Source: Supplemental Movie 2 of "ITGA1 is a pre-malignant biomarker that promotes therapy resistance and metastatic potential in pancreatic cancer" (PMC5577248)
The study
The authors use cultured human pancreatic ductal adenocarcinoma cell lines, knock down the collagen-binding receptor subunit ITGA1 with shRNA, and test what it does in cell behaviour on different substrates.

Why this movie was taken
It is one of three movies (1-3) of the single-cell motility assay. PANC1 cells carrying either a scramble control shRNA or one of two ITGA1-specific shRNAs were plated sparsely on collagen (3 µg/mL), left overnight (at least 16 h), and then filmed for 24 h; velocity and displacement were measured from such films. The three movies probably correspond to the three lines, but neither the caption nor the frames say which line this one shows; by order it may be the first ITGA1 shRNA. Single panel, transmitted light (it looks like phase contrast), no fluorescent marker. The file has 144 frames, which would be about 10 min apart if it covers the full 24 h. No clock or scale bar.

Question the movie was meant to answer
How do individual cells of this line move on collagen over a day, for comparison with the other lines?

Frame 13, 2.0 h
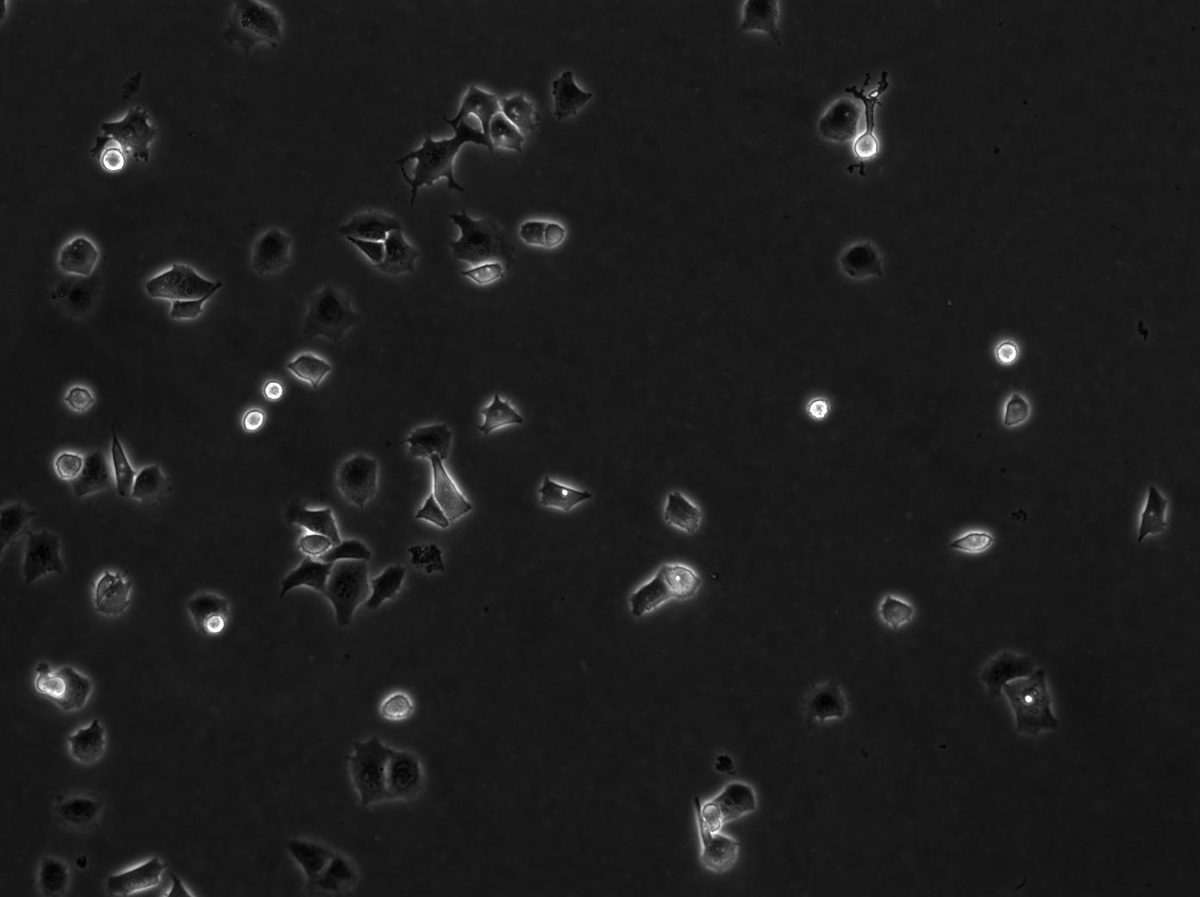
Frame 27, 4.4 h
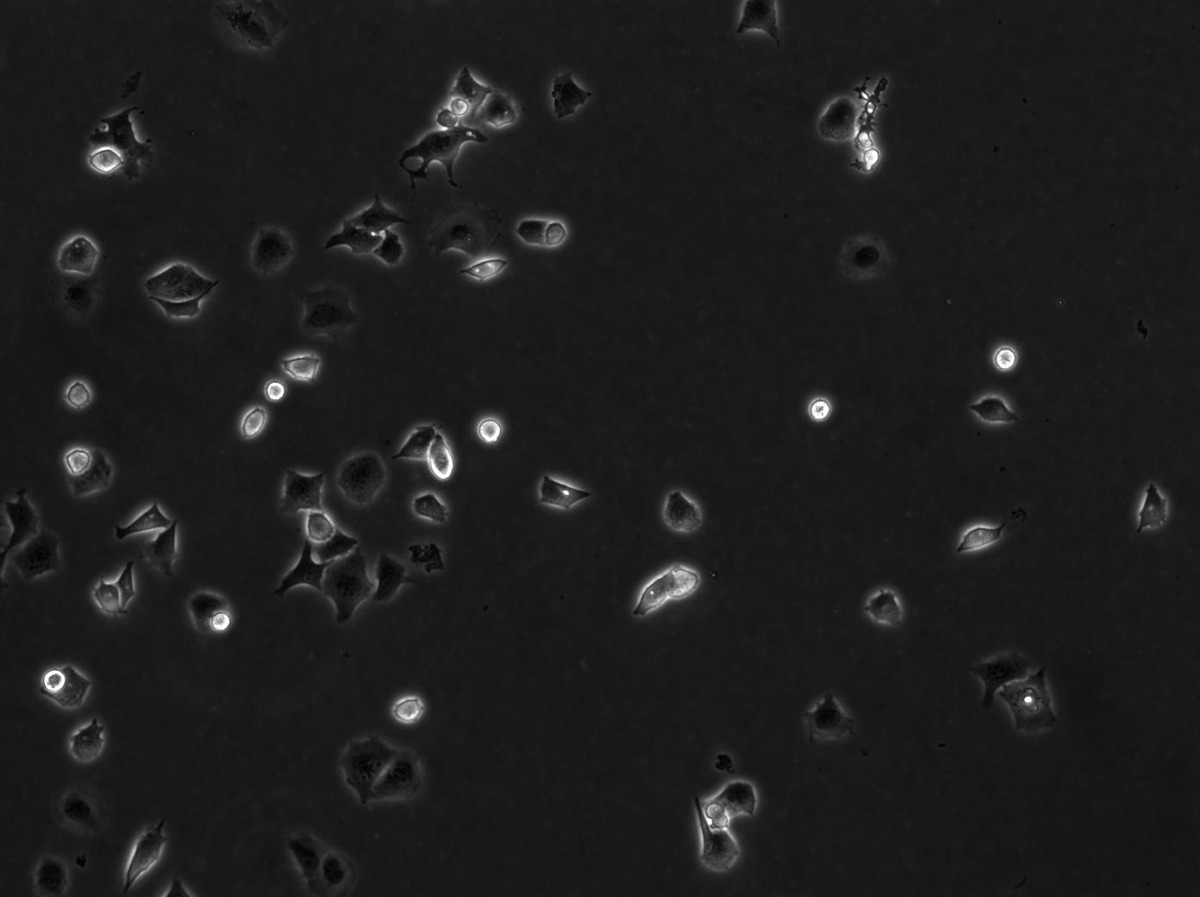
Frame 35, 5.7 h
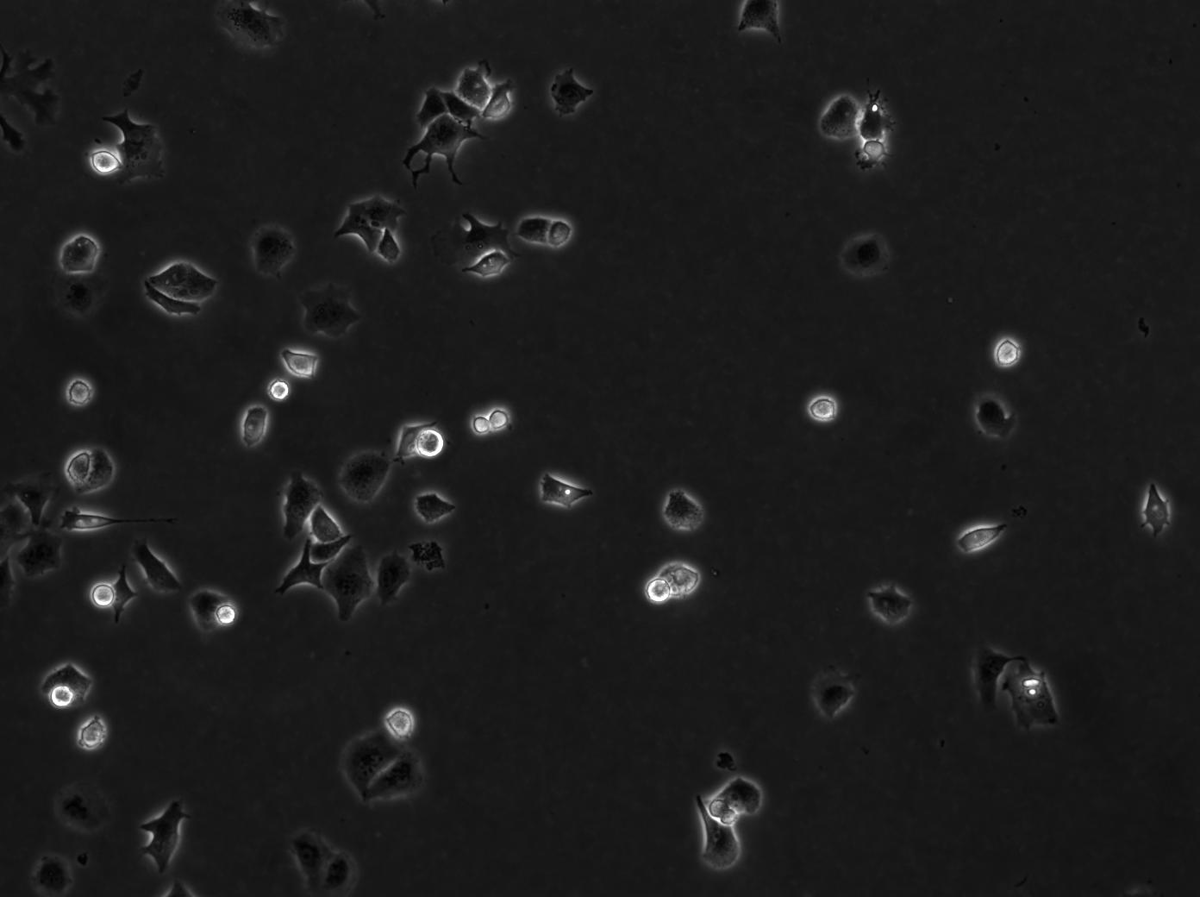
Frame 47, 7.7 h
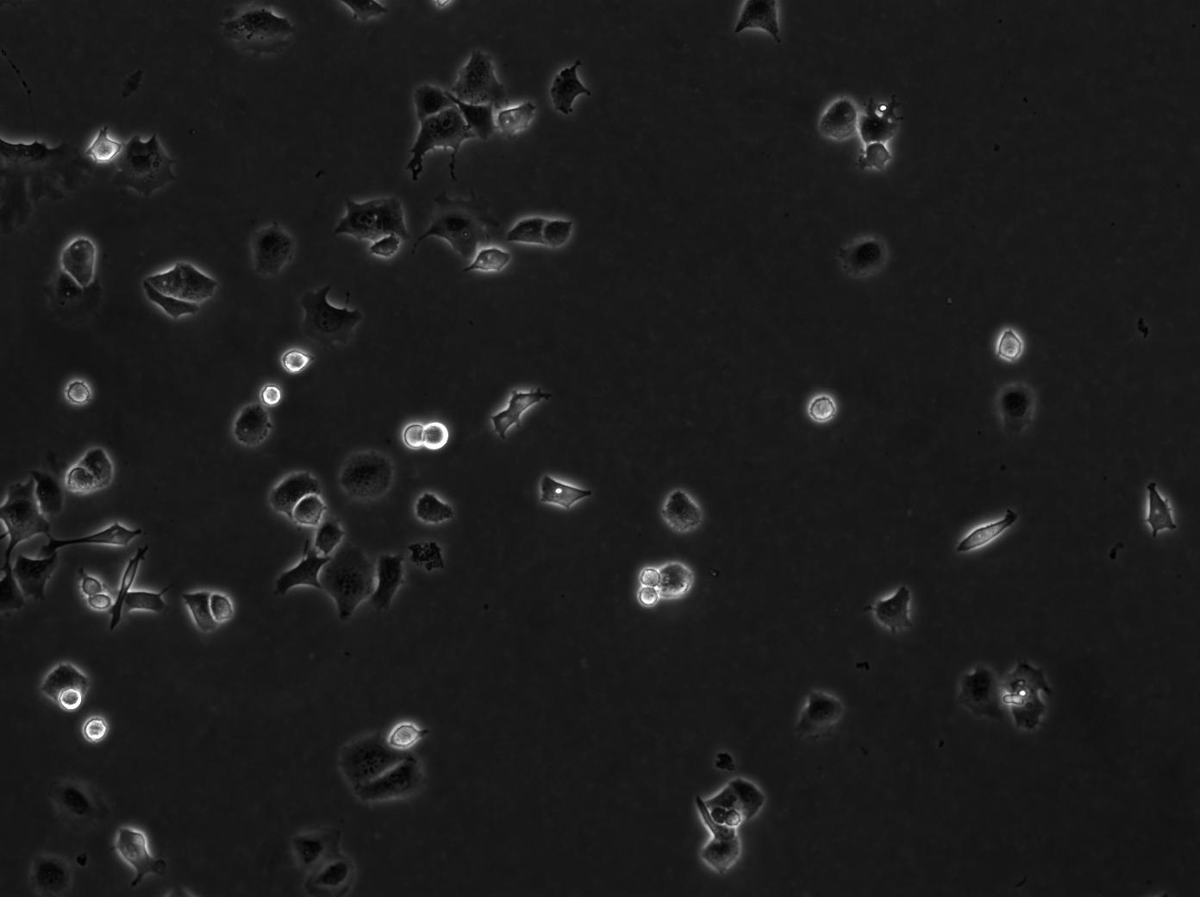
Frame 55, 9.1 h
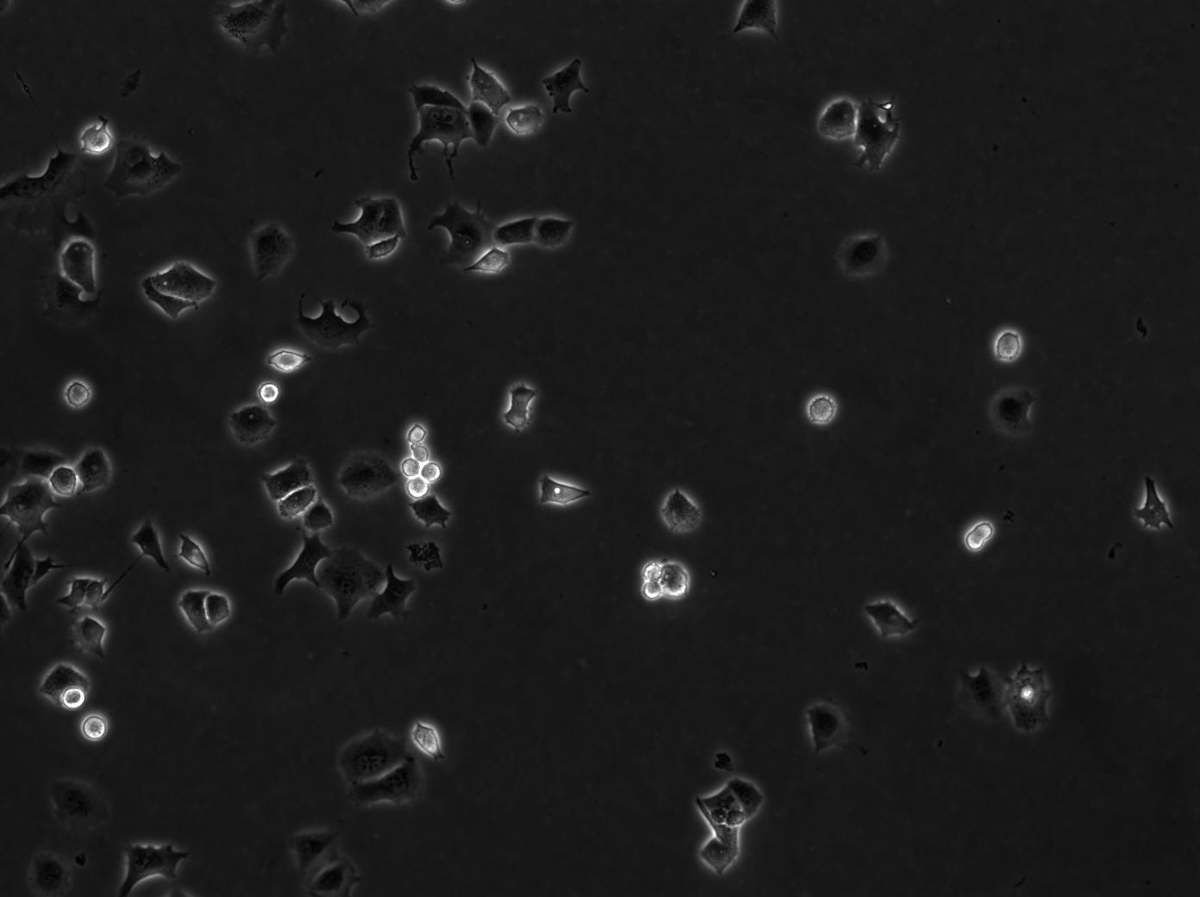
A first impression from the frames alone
Several divisions in one field look as if the furrow regressed. Seen: at least four cells become two bodies and later share one outline. Known: loss of β1-integrin function or adhesion can impair late cytokinesis, and regression leaves binucleate cells. Inference: if the film is a knockdown line, lowered collagen grip might contribute, which the background does not mention. Phototoxicity and PANC1's baseline instability are strong alternatives, and control rates were not scored.

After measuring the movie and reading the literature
Dividing pancreatic cancer cells sometimes merge back together
In this film 6 of 22 dividing cells whose outcome could be followed pinched into two or more bodies and then, one to four hours later, became a single outline again; this was clear in 3 of 21 divisions in a similar film and in none of 30 in the film that is probably the control.

An animal cell divides by pinching in two, and grip on the surface helps the daughters part. In this film 6 of the 22 divisions I could follow pinched and then undid it. The first reader's four sites are real. The lower-left ball furrows at frame 7 and is one ball by 14. The isolated cell is a dumb-bell at 58 and one outline from 68. The upper-central cell has two bodies until about 112 and one from 115-118 to the end. The left pair, already bilobed, furrows into about four bodies and ends as one flat cell. Two more are at 489,427 and 192,599.

The same happens in 3 of 21 divisions in Movie 3, and clearly in 0 of 30 in Movie 1. Movie 2 differs from Movie 1 (p = 0.004); Movie 3 alone does not (p = 0.06). Pooled p is 0.009, but two missed cases in Movie 1 would make it 0.11, and counting the four doubtful Movie 1 divisions as regressions 0.37. Scoring was not truly blind, and my automatic neck measure failed. Daughters in Movie 1 separate after equally violent blebbing, so rough anaphase alone is not the cause.

No label says which film is which line. Movie 1 has the most spread and changeable cells, as the paper reports for its control on collagen, so treating it as the control is inference.

The adhesion idea is plausible. Alpha5 integrin loss makes lung cancer daughters fuse in telophase, and beta1 loss or poor adhesion leaves about 20-26% of fibroblasts binucleate. It is untested here. One film per line cannot separate ITGA1 loss from the general stress of these lines, which have raised sub-G1 DNA on plastic too. The paper's own profiles speak against a build-up of failed divisions: polyploid PANC1 cells are about 2.5% in the control and about 0.5-0.7% in the knockdowns, and G2-M falls as well.

The paper does not mention division outcome, and my searches found no link between ITGA1 and cytokinesis. Verdict: the regressions are confirmed as outlines merging; the between-film difference is suggestive; the ITGA1 cause is open; it is a new case of a known kind. Blind scoring of several fields per line with nuclear and membrane markers, on collagen, fibronectin and plastic, would decide.

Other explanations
(a) Daughters overlap or press together without true fusion: about 10% for the nine as a group, higher for 192,599. For: the Movie 1 pair that looked single and then parted. Against: single for hours in the others.
(b) Stress or death-prone state of the knockdown lines, not adhesion: about 30%. For: the paper's sub-G1 rises from about 10% to 36-47% in PANC1 on plastic as well as collagen (read off Fig 2G); Movie 3 has cells dying after division (514,248). Against: several regressed cells later spread.
(c) PANC1 baseline instability plus chance between single fields: about 25%. For: small numbers, unresolved Movie 1 events (988,400; 751,136; 1121,245; 1099,221). Against: 0 of 30 clear in Movie 1.
(d) Cells that were already binucleate or multipolar failing again: part of it. For: left pair already bilobed; partial three-body cases in Movie 3 (427,188; 172,665). Against: other counted cells began as one round body.
(e) Phototoxicity: about 5%. It should affect all films; no dose data.
(f) Blebbing tearing the division apart: Movie 1 blebs as violently and its daughters separate, so blebbing alone is not enough.

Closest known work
Nearest, opened: PMC3742740. Alpha5 integrin silencing in NCI-H460 lung cancer cells on fibronectin gives bipolar or tripolar furrows and daughters fusing in telophase, filmed every 10 min. Same phenotype and integrin subunit loss; differs in subunit, matrix and cancer. What is left as new: a possible instance with ITGA1 on collagen in pancreatic cancer cells, unproven.
PMC4571092 (opened): beta1 siRNA gives about 26% binucleate fibroblasts; suspension about 20% v under 2%; bridges regress on soft matrix. Differs: normal fibroblasts, fibronectin.
PMC3741384 (opened): beta1-null mouse cells in suspension become bilobed or multilobed; about 19% are binucleate after re-attachment. Resembles the bilobed left pair.
PMC4891019 (abstract only): cytokinesis regression after chrysotile.
Searches on ITGA1, alpha1/alpha2 integrin and PANC-1 with cytokinesis or multinucleation found no such report; they cover titles and abstracts in the open part of PubMed Central only.

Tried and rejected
First round-cell detector crashed on output, rerun. Neck-width and solidity measure not discriminating. Brief shared outline rejected as a criterion (Movie 1 252,638). Main 817,405 completed (line visible at 144). Movie 3 744,529 (round cell on a spread one) and 366,60 (dividing line) counted as completed.
My first count (6/18, 3/17, 0/22) used a hand-picked sheet to which the left pair was then added. Rechecking the omitted divisions added 4 completed in Movie 2 and 4 in Movie 3. In Movie 1 it added 8 completed (860,280; 1034,197; 1007,660; 694,87; 681,530; 671,880; 736,216; 967,695). 860,280 looked like one ball but a second flat cell is present. Left unresolved: Movie 2 342,885; Movie 3 582,662, 868,203 and 1134,543; Movie 1 751,136, 1121,245, 1099,221. Movie 1 988,400 has two bodies at 48-49 and then one dominant cell in view, so it is also doubtful, though counted as completed.

